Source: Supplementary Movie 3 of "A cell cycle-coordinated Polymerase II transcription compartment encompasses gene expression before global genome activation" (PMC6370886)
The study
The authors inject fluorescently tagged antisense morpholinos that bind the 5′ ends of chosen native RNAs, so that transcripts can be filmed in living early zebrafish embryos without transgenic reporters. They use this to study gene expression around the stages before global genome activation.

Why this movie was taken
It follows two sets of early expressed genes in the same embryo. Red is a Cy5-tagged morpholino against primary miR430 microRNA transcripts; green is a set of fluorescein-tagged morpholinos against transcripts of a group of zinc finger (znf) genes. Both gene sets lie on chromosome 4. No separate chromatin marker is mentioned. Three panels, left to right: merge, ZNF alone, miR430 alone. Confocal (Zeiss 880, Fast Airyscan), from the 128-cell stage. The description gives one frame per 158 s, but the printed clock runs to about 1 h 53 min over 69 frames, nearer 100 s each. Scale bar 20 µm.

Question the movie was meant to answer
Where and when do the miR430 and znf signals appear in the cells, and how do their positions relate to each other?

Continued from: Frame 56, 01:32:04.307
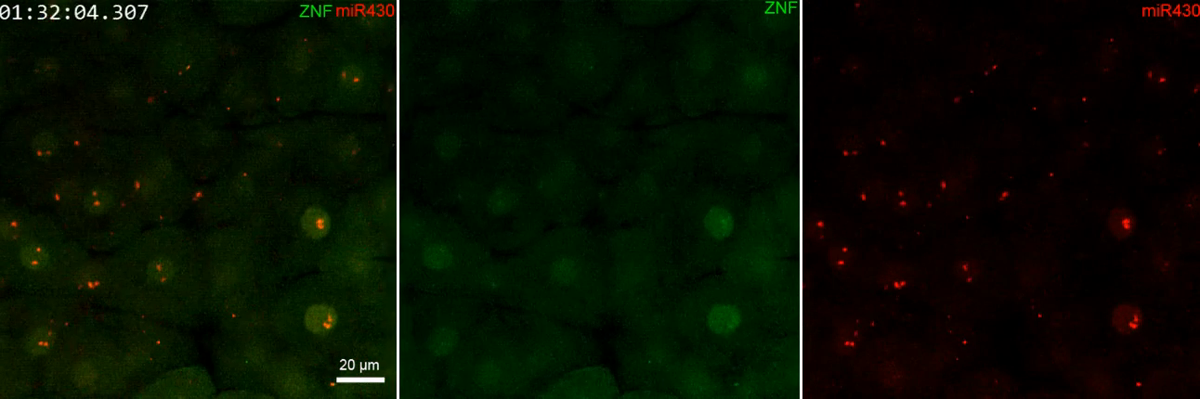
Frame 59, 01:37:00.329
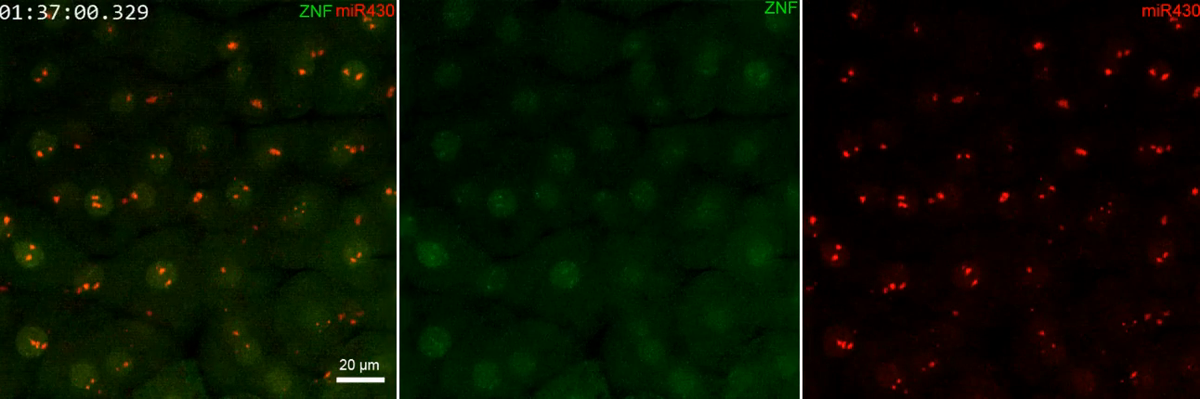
Interphase transcription has now spread across most of the blastoderm, just as its two slowest cells finish their long cycle. On the left, miR430 foci grow into large, mostly paired bodies. In central and upper nuclei, faint specks at 01:33:43 become clear foci by 01:35–01:37, so activation there follows the left by roughly 3–5 min. Some nuclei hold three foci, perhaps replicated loci separating or an older cluster nearby.

ZNF points become distinct in several left nuclei by 01:35–01:37, about 5 min after clear miR430 foci. Some overlap miR430 and others lie apart, supporting a shared neighbourhood without complete coincidence.

The lower slow nucleus loses its haze by 01:35:21, about 36 min after its mother did, and the upper by 01:37, some 13–15 min after most neighbours. Their large bodies resolve into several small foci, spread over about 13 µm in the lower cell by its first haze-free frame. Nuclear-envelope breakdown and transcript release probably explain this, possibly with spindle forces parting the lower clusters.

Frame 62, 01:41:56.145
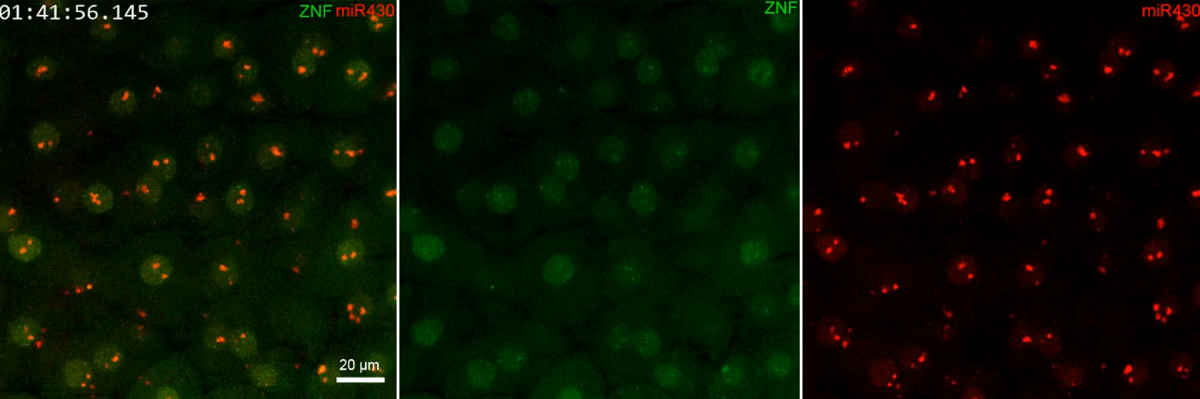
Most blastomeres are now in interphase together, with miR430 active in nearly every nucleus in view; roughly 30–35 show probe haze. Late nuclei join in: above centre, a faint speck becomes a clear focus by 01:40–01:41. In a right-of-centre nucleus, a small third focus vanishes by 01:40 while the paired foci enlarge, favouring an older RNA cluster over replicated loci there. Another nucleus keeps one large and one small focus about 7 µm apart, suggesting unequal output from its two alleles.

ZNF probe fills more nuclei, but its foci remain fine points, several per nucleus in places and not all on miR430, as expected if dispersed znf genes are active.

The upper slow cell's compact specks fade by 01:40, while a separate weak focus beside them grows and gains faint haze by 01:41. Because only 3–5 min have passed since that cell lost its haze, against roughly 10 min between loss and return elsewhere, this is more likely a late neighbouring nucleus than a daughter. Meanwhile one early lower-left cell loses its haze and its miR430 bodies become compact points, and the nucleus below it dims, perhaps the next mitoses beginning.

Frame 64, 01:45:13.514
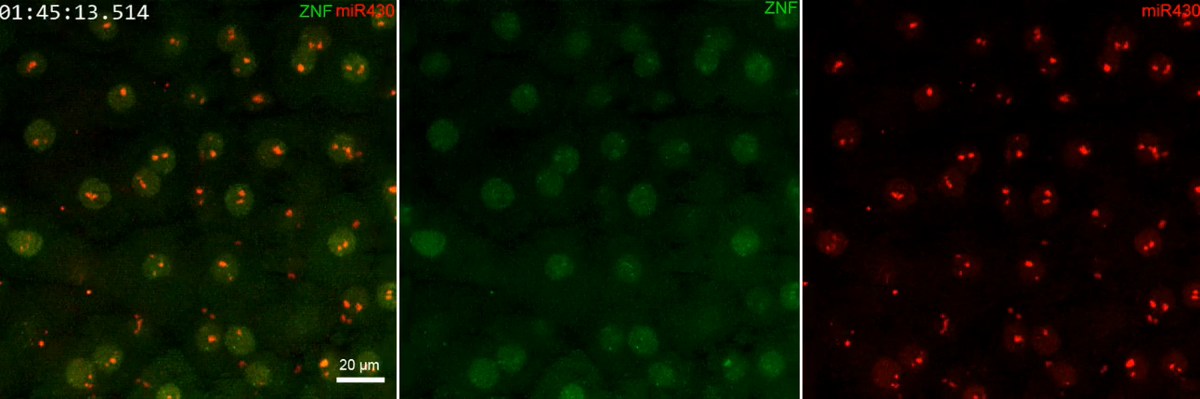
The left side of the blastoderm, which entered this interphase first, is now winding down, while late nuclei elsewhere are still switching on. One lower-left nucleus loses its haze by 01:43:34, about 26 min after the last loss in that area, consistent with lengthening cycles; its miR430 foci dwindle to a compact point. Several neighbours keep their haze, yet their large miR430 bodies shrink or split into finer foci, and one nucleus contracts. Output probably falls as chromatin condenses, before the envelope breaks down.

Above centre, two nuclei with little or no focus at 01:41:56 gain clear miR430 foci by 01:45. Near the centre, a single miR430 body splits into two smaller points 4–5 µm apart while the faint haze beside it fades, so that cell is probably also starting mitosis rather than activating a second allele.

In a four-focus cell at right, the clearer haze encloses two foci and leaves two outside, supporting inherited RNA clusters beside two active loci. ZNF stays as fine nuclear points, without growing into comparable bodies.

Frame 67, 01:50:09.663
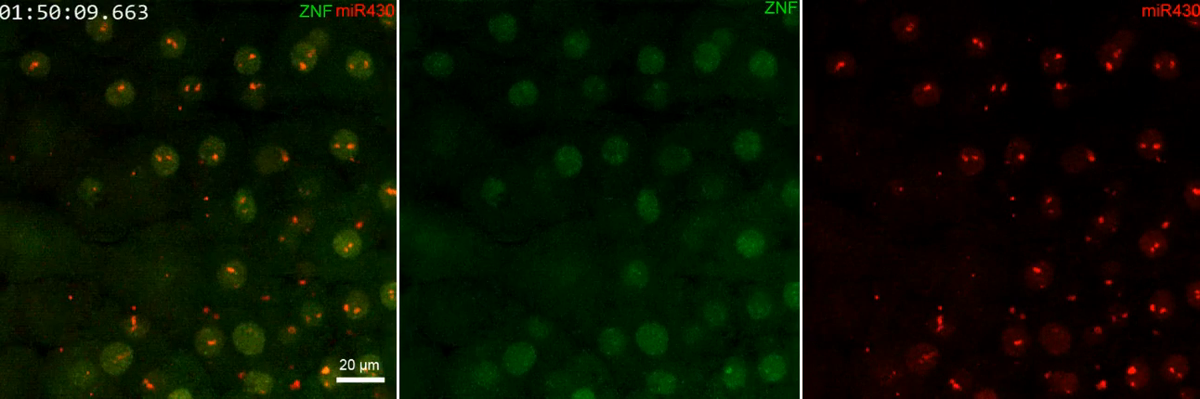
Mitosis is probably sweeping through the left of the blastoderm, roughly in the order its cells entered this interphase. One nucleus loses its probe haze by 01:46:52, two more by 01:48:30 and others by 01:50, mostly 26–30 min after the previous losses there, so the cycle is still lengthening. Where the far-left nucleus disappears, ZNF-probe signal spreads into a broad, faint glow, as expected when a broken envelope releases nucleoplasm; this makes a focus shift less likely.

The miR430 bodies often weaken beforehand. One becomes faint threads plus a point while its nucleus remains visible at 01:48:30; by 01:50 only a small hazy remnant with one point is left. Transcription has probably stopped, with RNA dispersing from the locus before breakdown. A neighbouring cell's three foci become specks, spread and mostly fade.

At right, two small nuclei form where the lower slow cell was, faint at 01:46:52, about 11 min after its haze loss. They gain miR430 foci by 01:48:30 and bright ones, paired in one nucleus, by 01:50, and are probably its daughters resuming transcription. Other right-hand and upper nuclei keep strong, often paired miR430 foci, although one near the centre narrows to an oval, perhaps nearing mitosis. ZNF remains mainly nuclear haze with fine points.

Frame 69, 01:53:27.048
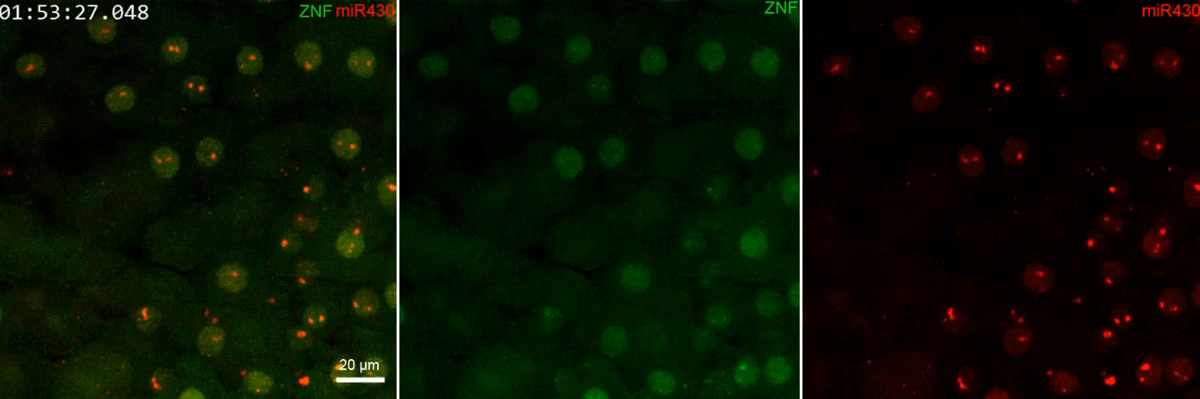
Mitosis is continuing from the left into the central blastoderm, while cells on the right keep transcribing. The narrowed oval nucleus loses most of its haze by 01:51:48, leaving a mottled remnant that is gone by 01:53, and its two miR430 foci reduce to one dim point, then nearly vanish. A neighbour's haze goes at 01:51:48 too, its peripheral focus splitting into fine specks. Two lower nuclei, one already almost without miR430 foci, turn mottled before disappearing by 01:53, consistent with chromatin condensing before envelope breakdown. Sharper clefts around the left cells fit rounding or division.

At right, the lower slow cell's probable daughters keep bright foci, and several other faintly hazy nuclei gain brighter miR430, as expected for cells starting a new interphase, though movement into the section could contribute. Most upper nuclei stay intact with mostly paired foci, some weakening, but one loses its haze and its focus breaks into specks.

ZNF remains mostly haze with fine points, but one lower-right nucleus holds a clear focus coinciding with miR430, so strong joint accumulation still occurs in some cells. The movie thus ends with active, shutting-down and dividing cells side by side.

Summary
Fast, maternally driven cleavage cycles leave the blastoderm only short interphases for transcription. As nascent RNA gathers at active genes, bound morpholino forms foci, and nuclear probe haze serves here as an indirect interphase marker. Foci were absent at first, when little tissue was in the section, and became clear by 13:09. By 41:06 most cells in view carried small, mostly paired foci containing both probes. Nuclei regained and lost haze repeatedly as cells divided, with new foci forming within them near 31, 49, 69 and 92–97 min.

In later cycles interphase miR430 foci grew from points into large bodies, then shrank or fragmented around haze loss, probably as mitosis stopped transcription. Many compact clusters outlasted the haze. Intervals between haze losses were about 20 min for two cycles, then 23, then 26–30, while one slow lineage took about 36 and neighbouring cells fell out of step. By 01:53 left-hand cells were shutting down or dividing while many right-hand and upper nuclei still transcribed. Chromosomes and envelopes were never seen directly.

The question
The movie answers this partly. Both gene sets appear mainly as nuclear foci, often two per nucleus, as expected for two chromosome 4 homologues; some clusters lie outside nuclei. Signals are clear by 13:09 and coincide at nearly every focus through 41:06, including paired foci. This supports expression in a shared neighbourhood; large miR430 bodies with almost no ZNF later on argue against bleed-through. From 49:19, miR430 usually becomes visible first and grows larger; at 01:09:03 many foci lack distinct ZNF. By 01:37:00 ZNF points lie on, beside or away from miR430, yet one lower-right nucleus shows a coincident focus at 01:53:27. True activation order and gene contact remain unresolved, because probe sensitivity differs and there is no chromatin marker or control morpholino.

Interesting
1. Compact clusters outlast the haze and part between daughters in successive divisions, once two to one (01:00–01:09). Released RNA may be inherited unequally, perhaps carried by the spindle. In a histone-marked embryo from the same study, miR430 clusters likewise shrink as chromosomes condense and lie beside, not in, the dividing chromatin. Confidence is moderate to high for release, lower for spindle transport; image chromatin, spindle and RNA together, and use a non-targeting morpholino to exclude probe aggregates.

2. ZNF signal is at least about half the miR430 signal in most foci before 46 min, but about a tenth in later ones, where it lags and fades sooner. Its transcripts could be less stable, or output could shift toward miR430. Confidence is high for the changing balance in signal, low for its cause. Swap the fluorophores, count RNAs by single-molecule FISH, and block transcription at a fixed stage.

3. Late miR430 bodies often shrink before nuclear haze disappears, while slow nuclei keep large ones (01:22, 01:45–01:50), and a slow cell's daughter is slow again. Cycle length may limit transcript output, with shutdown beginning before envelope breakdown. Confidence is moderate; film with histone and envelope markers, then lengthen or shorten interphase by altering Chk1 activity.

